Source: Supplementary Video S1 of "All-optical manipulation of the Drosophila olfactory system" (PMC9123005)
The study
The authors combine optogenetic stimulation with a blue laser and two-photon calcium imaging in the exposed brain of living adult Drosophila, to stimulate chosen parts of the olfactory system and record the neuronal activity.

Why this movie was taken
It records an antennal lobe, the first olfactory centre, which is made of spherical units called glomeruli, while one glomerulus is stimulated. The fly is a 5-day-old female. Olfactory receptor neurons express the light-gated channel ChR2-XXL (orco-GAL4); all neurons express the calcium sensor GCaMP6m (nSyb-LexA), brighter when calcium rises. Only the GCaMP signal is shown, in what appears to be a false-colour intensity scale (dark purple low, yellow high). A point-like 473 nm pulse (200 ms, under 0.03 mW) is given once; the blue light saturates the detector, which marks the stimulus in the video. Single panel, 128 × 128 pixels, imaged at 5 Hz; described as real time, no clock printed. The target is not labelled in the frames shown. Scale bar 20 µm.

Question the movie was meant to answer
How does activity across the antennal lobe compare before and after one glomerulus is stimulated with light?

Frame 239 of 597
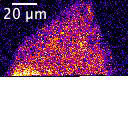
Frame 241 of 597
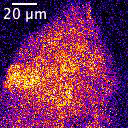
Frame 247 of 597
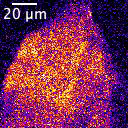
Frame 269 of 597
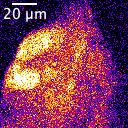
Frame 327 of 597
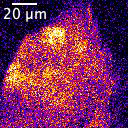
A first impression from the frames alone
Light aimed at the target never visibly enlarges the ongoing burst and may shorten it. All three pulses overlap a target burst: at its start (239), as it fades (359), and about 0.6 s in (third pulse, described in the notes). Afterwards the target is only moderately bright (241), partway down (361), or near rest slightly faster than usual. Direct excitation of its receptor terminals would be expected to add calcium. Possible explanations are depolarisation block of terminals, rapid presynaptic inhibition, a refractory unit, or a target whose receptor neurons carry little ChR2-XXL, so that it is affected mainly indirectly. The saturated scan may hide a brief peak.

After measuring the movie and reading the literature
Light pulse may cut a calcium burst short
In one fly, none of three blue pulses visibly enlarged the burst under way in the targeted smell-processing unit, and after one pulse (possibly two) the burst faded faster than the unit's own spontaneous bursts; why is untested.

What cannot be settled comes first: no pulse falls in silence, there is one fly, no control movie and no blocker, and the signal during each pulse is lost to saturation. Cause is therefore untested.

The bursting unit fires calcium bursts about every 13 frames before light. The movie contains three pulses, about 120 frames apart, although the paper describes one. Each overlaps a burst, at a different phase, and none of the three visibly enlarges it.

Shortening rests mainly on one pulse. Pulse 3 arrives two to three frames into a burst and on the first readable frame the unit is nearly at rest. None of 46 spontaneous bursts loses such a fraction in that time, in four of six regions and on both intensity scales, nor with one extra unrecorded frame. Two extra frames would remove the result. At the light mark itself the drop is less unusual (4 of 46), and by absolute drop one of 46 equals it. Pulse 1 strikes during the upstroke; the unit is then at 153 when matched bursts are at 203±18, none of 26 as low, but one missing frame weakens this to 2 of 25. Pulse 2 arrives as a burst ends; the next is on schedule and ordinary.

Light did add calcium after pulse 1, mostly outside the bursting unit: in a lateral unit quiet until then, ventrally and across the neuropil. The paper's stimulation mark lies near the border between the two units, and its first region pools both. Over the next 100 frames the bursting unit became more active (12.1 against 7.2 bursts per 100 frames), against lasting depolarisation block.

I still rank recruited inhibition first, at 33%. Optogenetic drive of one fly receptor class is known to inhibit other glomeruli, with GABA neurons implicated. But after pulse 3 almost nothing else lights up, so no source of inhibition is visible. Coincidence or missing scan time follows at 30%: the paper states 5 Hz, its Fig. 4d implies about 6 Hz, and the supplement's example recording bounds missing time only to about a frame.

The paper already says light hardly changed this glomerulus and plots pulse 1. What is left as new is a fast burst decay after one pulse, perhaps two, plus the pooled lateral unit and the unreported later pulses. That is a modest lead; a phase-response experiment with a gated detector would test it.

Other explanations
1. Coincidence or hidden time, 30%. Methods say 5 Hz; Fig. 4d matched to the movie implies about 0.16-0.17 s per frame (inference), so a 200 ms pulse should exceed the 112-114 saturated rows seen and some time may be missing. Taking the first pulse at 40 s, as in the S3 example from another recording, the period is 20.15 s; S3's 106 frames at 0.190 s give 20.19 s. That suggests missing time below about one frame, but S3 is itself only good to one frame. One frame weakens pulse 1, not pulse 3; two frames remove pulse 3.
2. Intrinsic burst termination or phase reset by brief extra depolarisation, 15%. For: rhythmic unit, truncation only inside a burst. Against: no shift of the next onset after pulse 2.
3. Depolarisation block of terminals, 10%. Documented for ChR2 in mouse neurons (PMC3904216). Against: faster, higher bursting after pulse 1.
4. Target receptor neurons with little ChR2-XXL, or light mainly driving the lateral unit, 10%. Explains no enlargement (M's trough rise of about 20 is close to the neuropil's 17), not shortening by itself.
5. Bleaching, drift, detector gain loss, 2%. Shift, background and neuropil are steady.

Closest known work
PMC9123005 (source, opened): already says light hardly changed the bursting target. Left as new: fast burst decay after pulse 3 (and perhaps 1), the pooled lateral unit, later pulses.
PMC6416470 (opened; nearest outside paper): optogenetic activation of one fly receptor class inhibits odour responses of other glomeruli, with GABA local neurons implicated. Differs: genetic targeting, odour-driven responses, no spontaneous bursts or burst phase.
PMC4994068 (opened): presynaptic GABA-A and GABA-B receptors sharpen responses in fly receptor terminals. Differs: odour pulses, voltage imaging.
PMC3904216 (opened): depolarisation block with ChR2 in mouse neurons, increasing with pulse duration.
PMC12062127 (opened): synchronised spontaneous transients in cultured projection neurons, Innexin 7; no light perturbation.
PMC6175855 (abstract only): optogenetic activation of one mouse glomerulus, sparse output.
No match in ten searches for light-terminated antennal-lobe bursts.

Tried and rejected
Colour inversion left large colour residuals, so luma was used, with inversion as a check. Value-only matching of descending frames had pulse 3 lowest of the quiet-epoch matches (116-216, 29 matches); onset and peak alignment replaced it. The step test on M is uninformative (null SD 42). Against my reading: spot and lateral-edge ROIs do not show pulse 3 as clearly exceptional (4 and 1 of 46; with one extra frame 10 and 6), and absolute drop has one equal among 46 in luma. A phase shift after pulse 2 was looked for and not seen. Drift, background shift and gain loss rejected. Luma above about 225 is unreliable (clipping).

